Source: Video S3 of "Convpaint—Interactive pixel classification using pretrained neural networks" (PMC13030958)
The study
The authors present Convpaint, a napari plugin in which a user scribbles on a few image regions, a pretrained network or filter bank extracts image features, and a quickly trained classifier assigns every pixel to a class. They try it on several kinds of image data.

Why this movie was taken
It is the example workflow for 3D time-lapse data. A living acinus (spheroid) of MCF10A human mammary epithelial cells was filmed by lightsheet microscopy, one volume every 5 min, isotropic voxels of 0.145 µm. The cells express histone H2B as a nuclear marker and the ERK activity reporter ERK-KTR; only the H2B label is named in the frames. The movie opens with a title card. Then, left: H2B signal, darker meaning brighter fluorescence. Right: 3D rendering of the computed segmentation (VGG16 features from xy, xz and yz projections, then 3D watershed and overlap-based tracking); colours are nucleus identities, not a biological signal. No clock or scale bar is visible in the frames supplied; total duration is not stated.

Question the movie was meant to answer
How do the computed nuclear objects compare with the H2B signal in a dense 3D acinus, in space and over time?

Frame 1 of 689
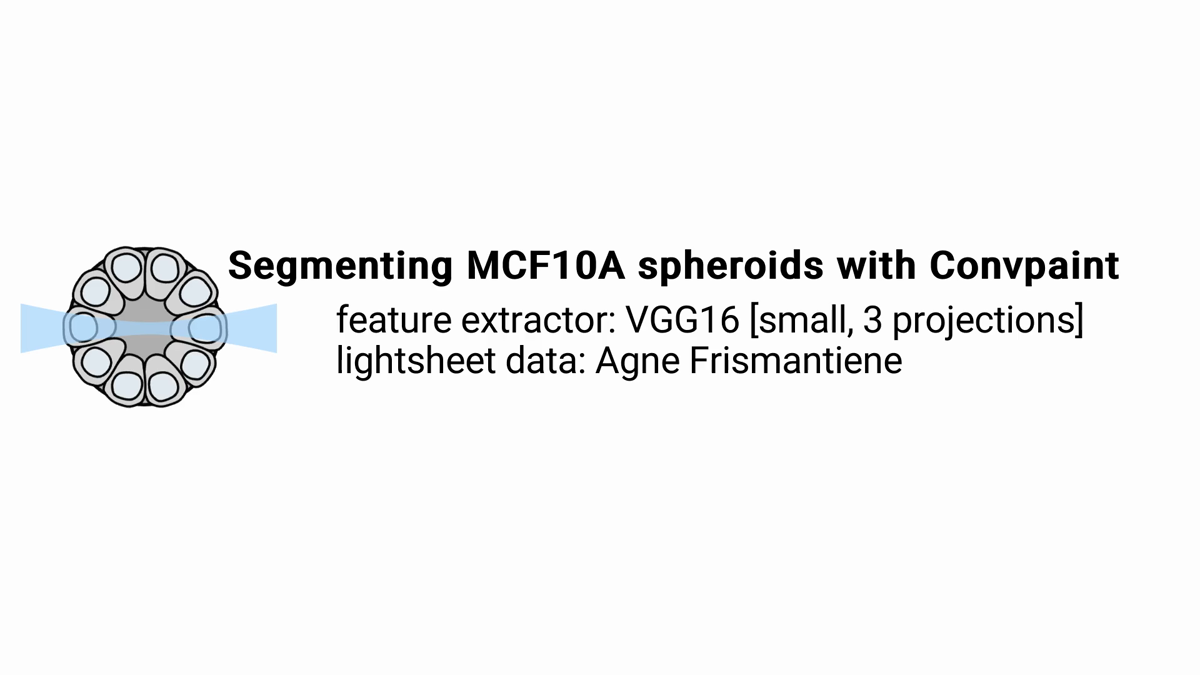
MCF10A cells are non-transformed human breast epithelial cells. In other work, when grown in basement-membrane matrix, single cells proliferate into a ball, the outer cells contacting matrix polarise and survive, and inner cells tend to die, leaving a hollow acinus that resembles a mammary alveolus. ERK, driven by EGF-family signals, comes in pulses that promote proliferation and survival; the KTR reporter leaves the nucleus when ERK is active, so reading it requires knowing where each nucleus lies. H2B, a core histone, supplies that outline: it marks chromatin throughout the cell cycle, diffuse in interphase and compact when chromosomes condense in mitosis or chromatin collapses in apoptosis.

The experiment tests whether computed objects follow these nuclei individually, where neighbours nearly touch in three dimensions and may move, divide or die between volumes 5 min apart. Crowding could fuse neighbours into one object, and condensed or dying nuclei could be split or lost.

No living cells are shown yet. The title card's drawing gives only the idealised architecture, a single layer of nucleated cells around a central lumen crossed by the light sheet. Whether this acinus is actually hollow, still filled, or dividing cannot be judged until the H2B signal appears.

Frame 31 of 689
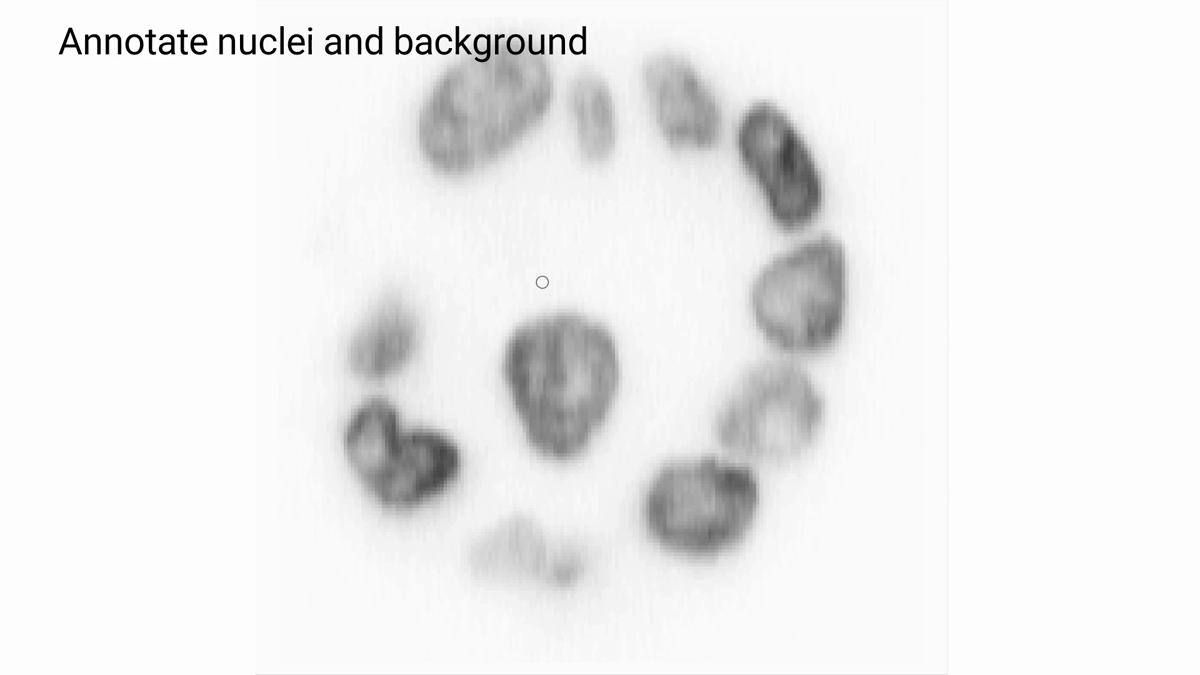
The acinus has most of its nuclei in a peripheral ring, as expected of outer cells that would contact matrix. In this single H2B section, about ten nuclear profiles surround a largely nucleus-free interior, with one large nucleus inside the ring. That inner nucleus has smooth edges and textured, uncollapsed chromatin, so its cell does not look apoptotic. It could belong to a cell not yet cleared from the centre, or to a wall cell bulging inward. The empty interior may be lumen or cytoplasm, since H2B marks neither membrane nor cell body.

The nuclei look interphase: chromatin is spread out, with paler patches that are probably nucleoli, and no metaphase plate is evident. Fainter profiles may be nuclei grazed near their ends or cells expressing less H2B. One dark, notched profile in the ring could be a lobed nucleus or two touching neighbours, the ambiguity that 3D segmentation must resolve. With only one section so far, no movement can be judged.

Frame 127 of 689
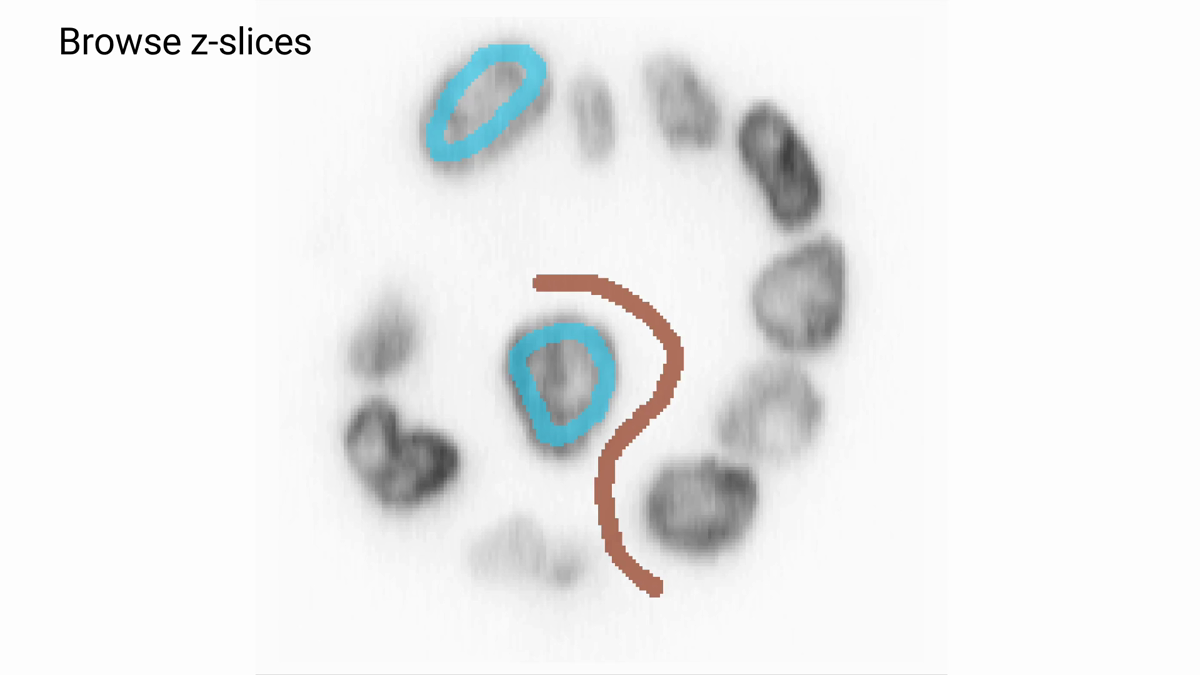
The acinus has not changed: every nucleus keeps its position, outline and chromatin texture because the same section of one volume stays on screen while a person labels it. This stillness says nothing about how motile or quiescent the cells are.

The labels define what will count as a nucleus. Two interphase nuclei, the inner one and a large one in the ring, are traced just inside their edges, where chromatin meets the nuclear envelope. The background stroke crosses the nucleus-free interior and passes between the inner nucleus and a wall nucleus. "Background" therefore probably pools cytoplasm with any lumen, which H2B cannot separate, so it will not show whether the acinus is hollow.

Neither example is mitotic or apoptotic, and the faintest profiles and the notched one remain unlabelled. Recognising those depends on how well the classifier generalises. Neighbouring z-sections, about to be browsed, could show whether the notched profile is one nucleus or two.

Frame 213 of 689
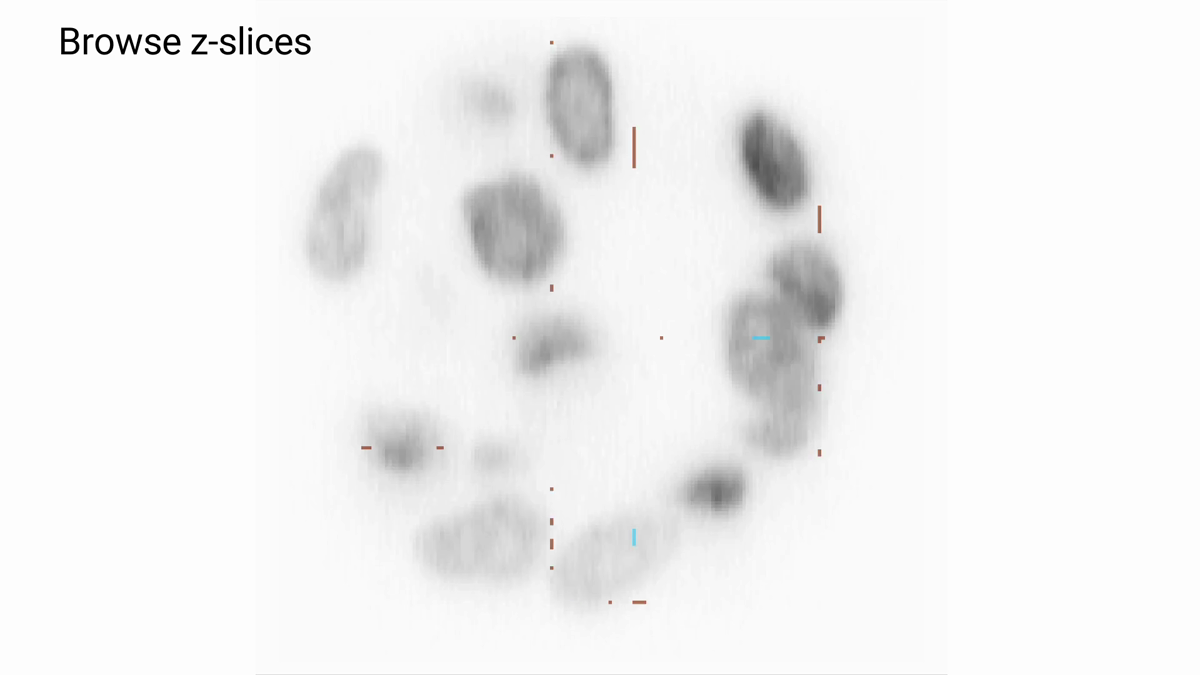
The acinus reads as a closed, crowded shell. The changing nuclei reflect depth, since one fixed volume is being browsed rather than cells moving. Toward one pole, nuclei replace the open centre because the section cuts the curving wall nearly face-on. Browsing back, the ring and open interior return, so the nucleus-poor space is capped at this end, though it could still be cytoplasm rather than lumen.

The inner nucleus shrinks to a crescent and nearly vanishes before another nucleus appears above it. Its cell is therefore probably a second layer beneath the cap, rather than part of the wall at this pole. The notched profile becomes a single compact one in adjacent sections, favouring one lobed nucleus over two neighbours. Other nuclei are bean-shaped or indented, perhaps moulded by packing, and on one side wall profiles overlap, where objects could easily fuse. No clear metaphase plate or fragmented chromatin appears in these sections.

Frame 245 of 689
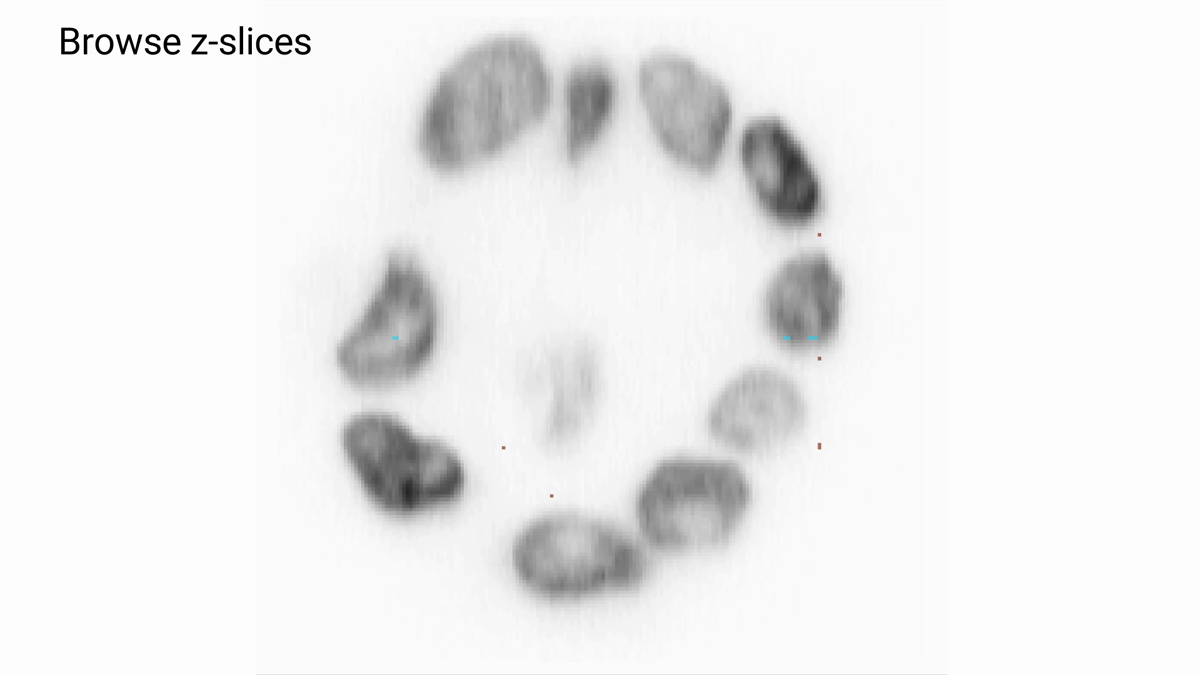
The acinus is still one fixed volume, so the nuclei change only because the sections move deeper through it. The inner nucleus grows from a sliver to a full profile and fades again while the ring stays wide, with no contact to other nuclei in these sections. It therefore lies below the cap and ends before the more open interior, though H2B cannot show whether its cell still touches the wall.

Dark chromatin streaks run along this nucleus through several sections, probably an infolded nuclear envelope lined with heterochromatin. A metaphase plate is unlikely, because the surrounding chromatin stays diffuse and fills a smooth outline.

The notched nucleus broadens from one compact body into two lobes with a dark seam. I earlier favoured one lobed nucleus; the seam makes two touching nuclei plausible again, yet the labels paint it as one. Wall nuclei that overlapped now separate. A faint nuclear tip labelled background becomes a distinct nucleus deeper, so the labels probably teach the classifier to trim such blurred ends.

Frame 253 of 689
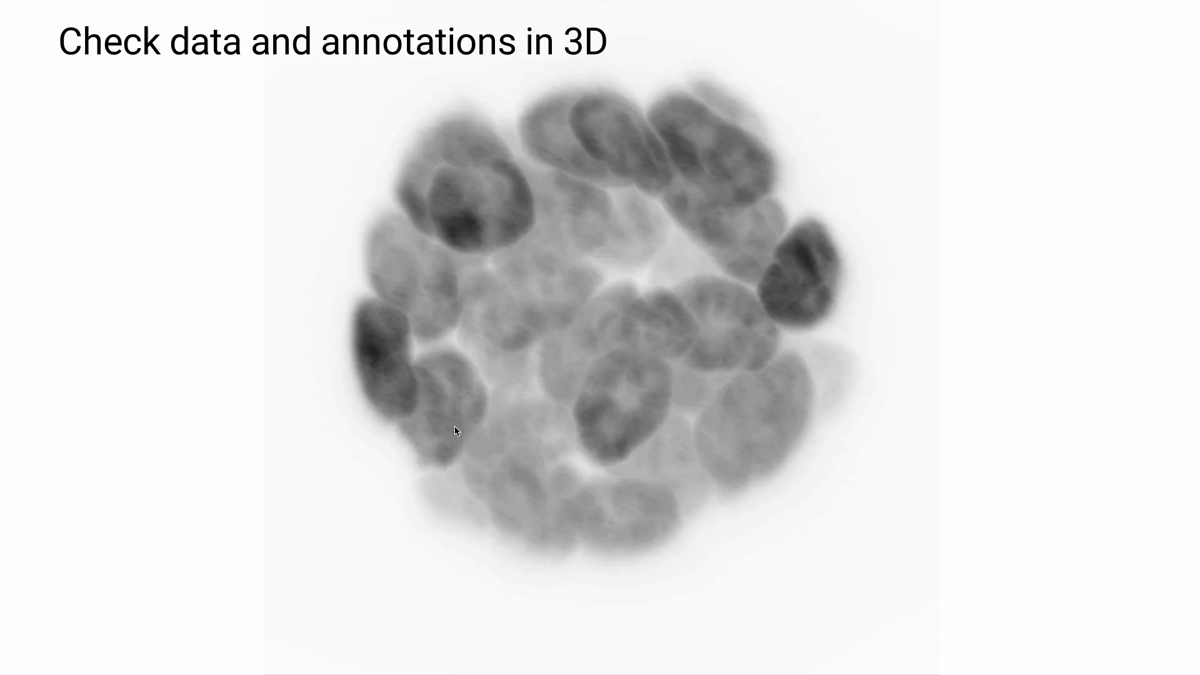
The acinus is now seen whole, as a roundish ball of at least twenty nuclei, probably more because some hide behind others. The abrupt change comes from switching one fixed volume from sections to a see-through 3D view, so no cell has moved. The nucleus-poor interior has not filled in: nuclei of the near and far walls now overlie it.

Many nuclei at the rim lie flattened along the surface, as expected of wall cells packed side by side. Overlap here need not mean contact, because depth is collapsed. One large rim nucleus contains a smaller, darker outline with an intense patch, which could be two nuclei in line or one folded nucleus. I cannot match it confidently to the notched profile.

H2B intensity differs strongly between nuclei, probably reflecting expression, DNA content or compaction, although depth in this rendering may also dim some. Most nuclei still look interphase, with pale patches inside smooth outlines and no clear metaphase plate.

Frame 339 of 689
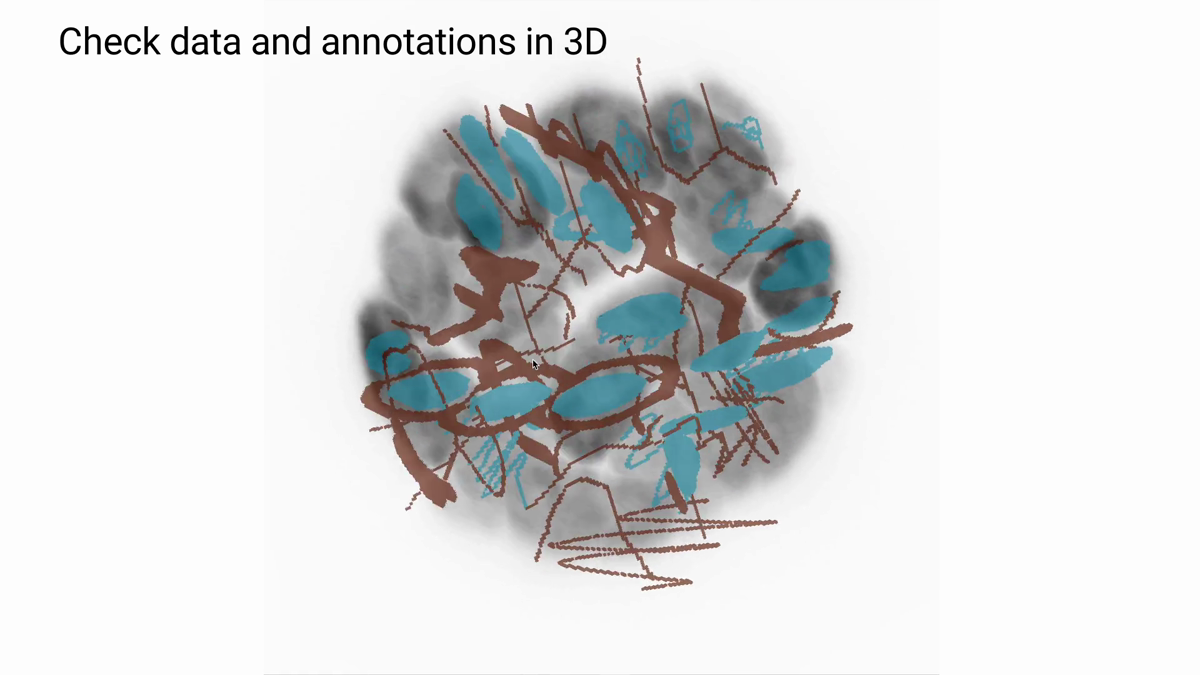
The acinus is unchanged; the same fixed volume is being turned, and its original arrangement returns when the view is turned back. What rotation adds is depth. The rim nucleus that seemed to contain a smaller, darker one now resolves into a large pale nucleus beside a compact one carrying the intense patch, favouring two nuclei in line over one folded nucleus. Because that patch stays dark from another angle, it is probably dense chromatin rather than chance overlap, but the smooth outline gives no clear sign of apoptotic fragmentation.

The nuclei also keep a rounded overall arrangement when turned, as expected of a roughly spherical acinus, with no clear metaphase plate exposed.

The labels then overlaid are thin patches in sections, so their flat shapes are not nuclear shapes. Background rings separate three adjacent nuclei, probably teaching the classifier the narrow cytoplasmic gaps where fusion is likeliest. Many nuclei remain unlabelled, so their recognition will depend on generalisation.

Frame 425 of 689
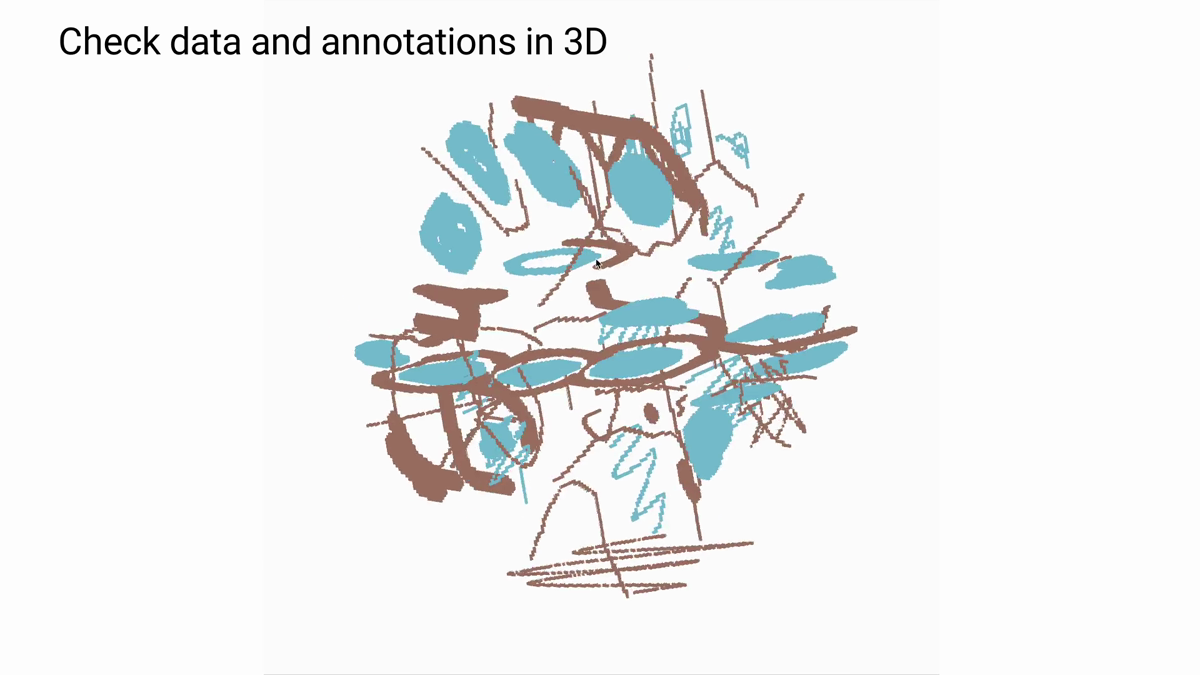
The acinus shows no biological change: the same volume is turned further, then the H2B signal is hidden, so the nuclei have neither lost chromatin nor left. With only the labels showing, the sheets at two orientations become clear. Turned edge-on, one set collapses to lines while the other opens into broad patches. The three ringed nuclei share one of these thin sheets, so they are genuine neighbours in a section, and the rings mark real narrow spaces rather than overlap in projection.

Sampling crossing planes matters because a flattened or elongated wall nucleus looks slim in one section and broad in another; examples of both probably help the classifier recognise it from any side. One edge-on sheet near the acinus margin carries only background, so that class probably includes surrounding matrix as well as cytoplasm and any lumen. Large gaps remain between labelled sheets, leaving many nuclei to be inferred.

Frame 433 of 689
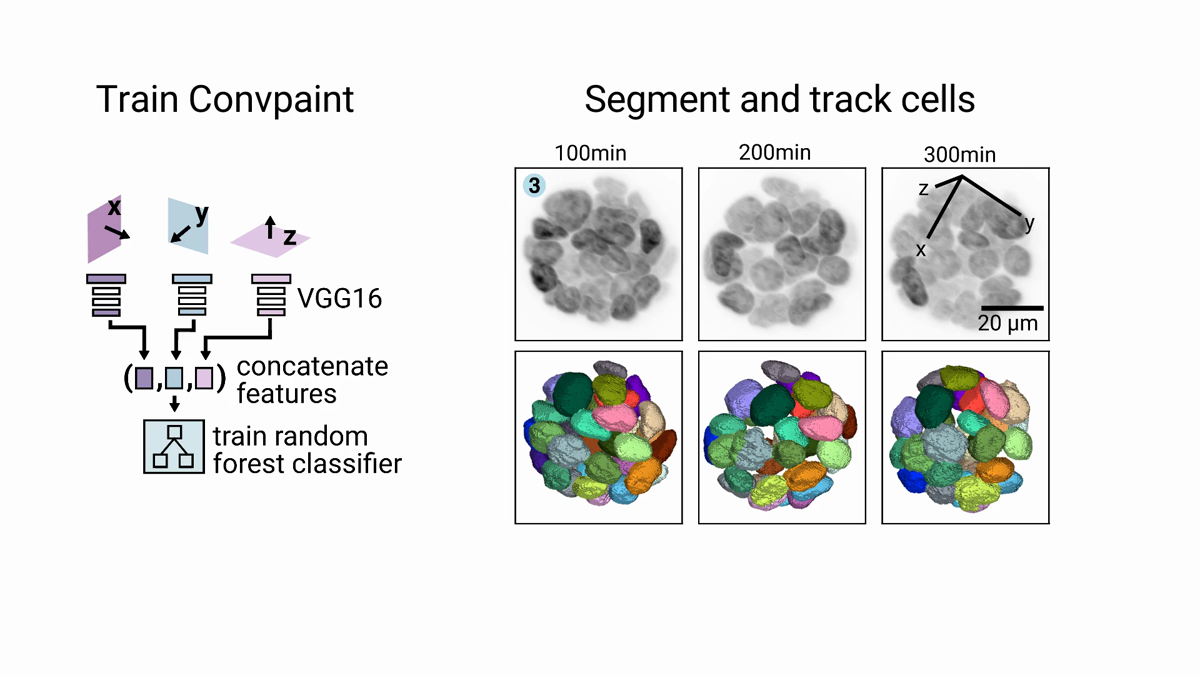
The acinus now shows real time for the first time, and many cells at its margin circulate together over hours while it stays a compact ball about 46 µm across. Between 100 and 300 min marginal nuclei share one sense, counter-clockwise: one slides about 15 µm along the top, others on the flank it approaches move down by 10 µm or more, and one on the opposite flank rises. Two large nuclei on the near face shift only about 4 µm, and one nucleus at the base goes the other way. Rotation of whole acini is known for MCF10A in other work, but here the turn is only partial, so cells probably slide past one another while junctions hold the epithelium together. Motion in depth could distort these distances.

The matching identities suggest that nuclei move far less than their own width in each 5 min step, which overlap-based tracking needs. H2B is fainter at 200 min than at 100 min across the ball, which could be bleaching or display scaling. No mitosis or death is evident in these three snapshots, although brief events could fall between them.

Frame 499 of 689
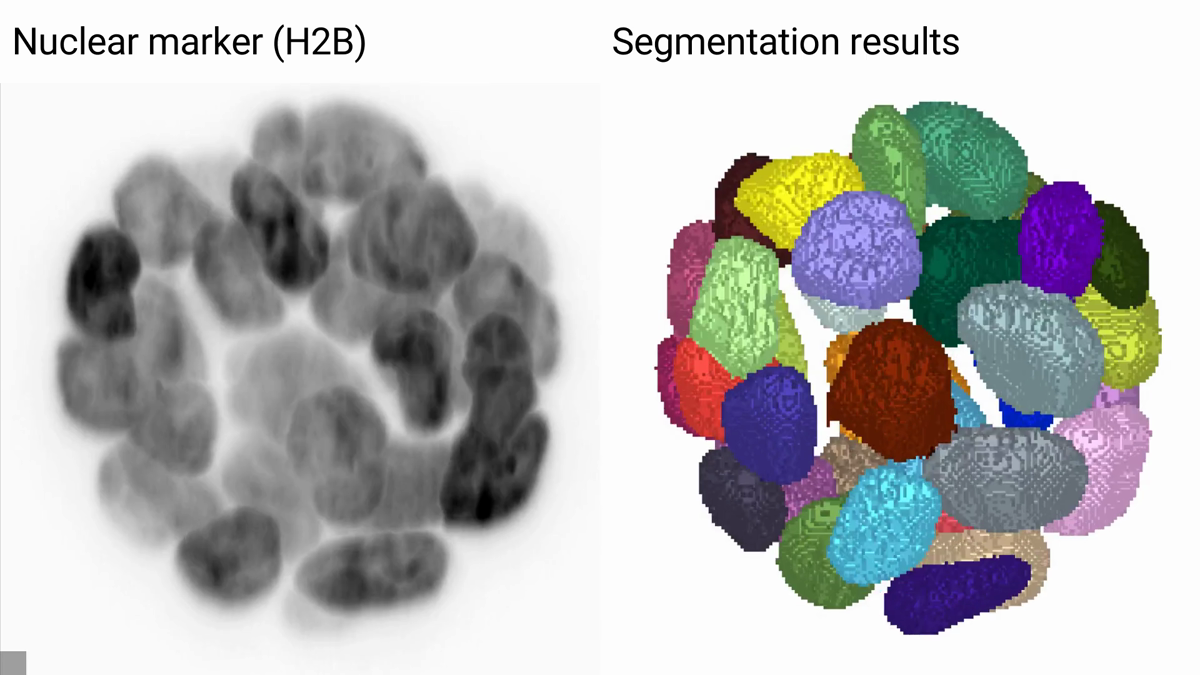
The acinus is a shell of roughly thirty visible nuclei. The jump from three small snapshots to one large volume is a change of display, so no movement can be read from it. White gaps run right through the object view, so some lines of sight cross both walls without meeting a nucleus. That fits a nucleus-poor interior and cytoplasm-filled spacing within the wall.

Dim nuclei are not lost: a large, pale nucleus near the centre has a full object, and a faint one at the margin becomes an elongated object in front of a brighter neighbour. The brightest H2B profiles mostly match objects at the rim or behind others, while the near-wall objects are mostly pale. Imaging depth therefore probably explains much of the contrast, with expression, DNA content or compaction adding to it.

Along one side, dark nuclei abut with thin seams between them. The lowest, notched mass matches one object, perhaps one folded nucleus; the others are partly hidden, so their separation cannot be checked. A bent nucleus nearby has coarse, dense chromatin but no clear fragmentation, and no metaphase plate is evident.

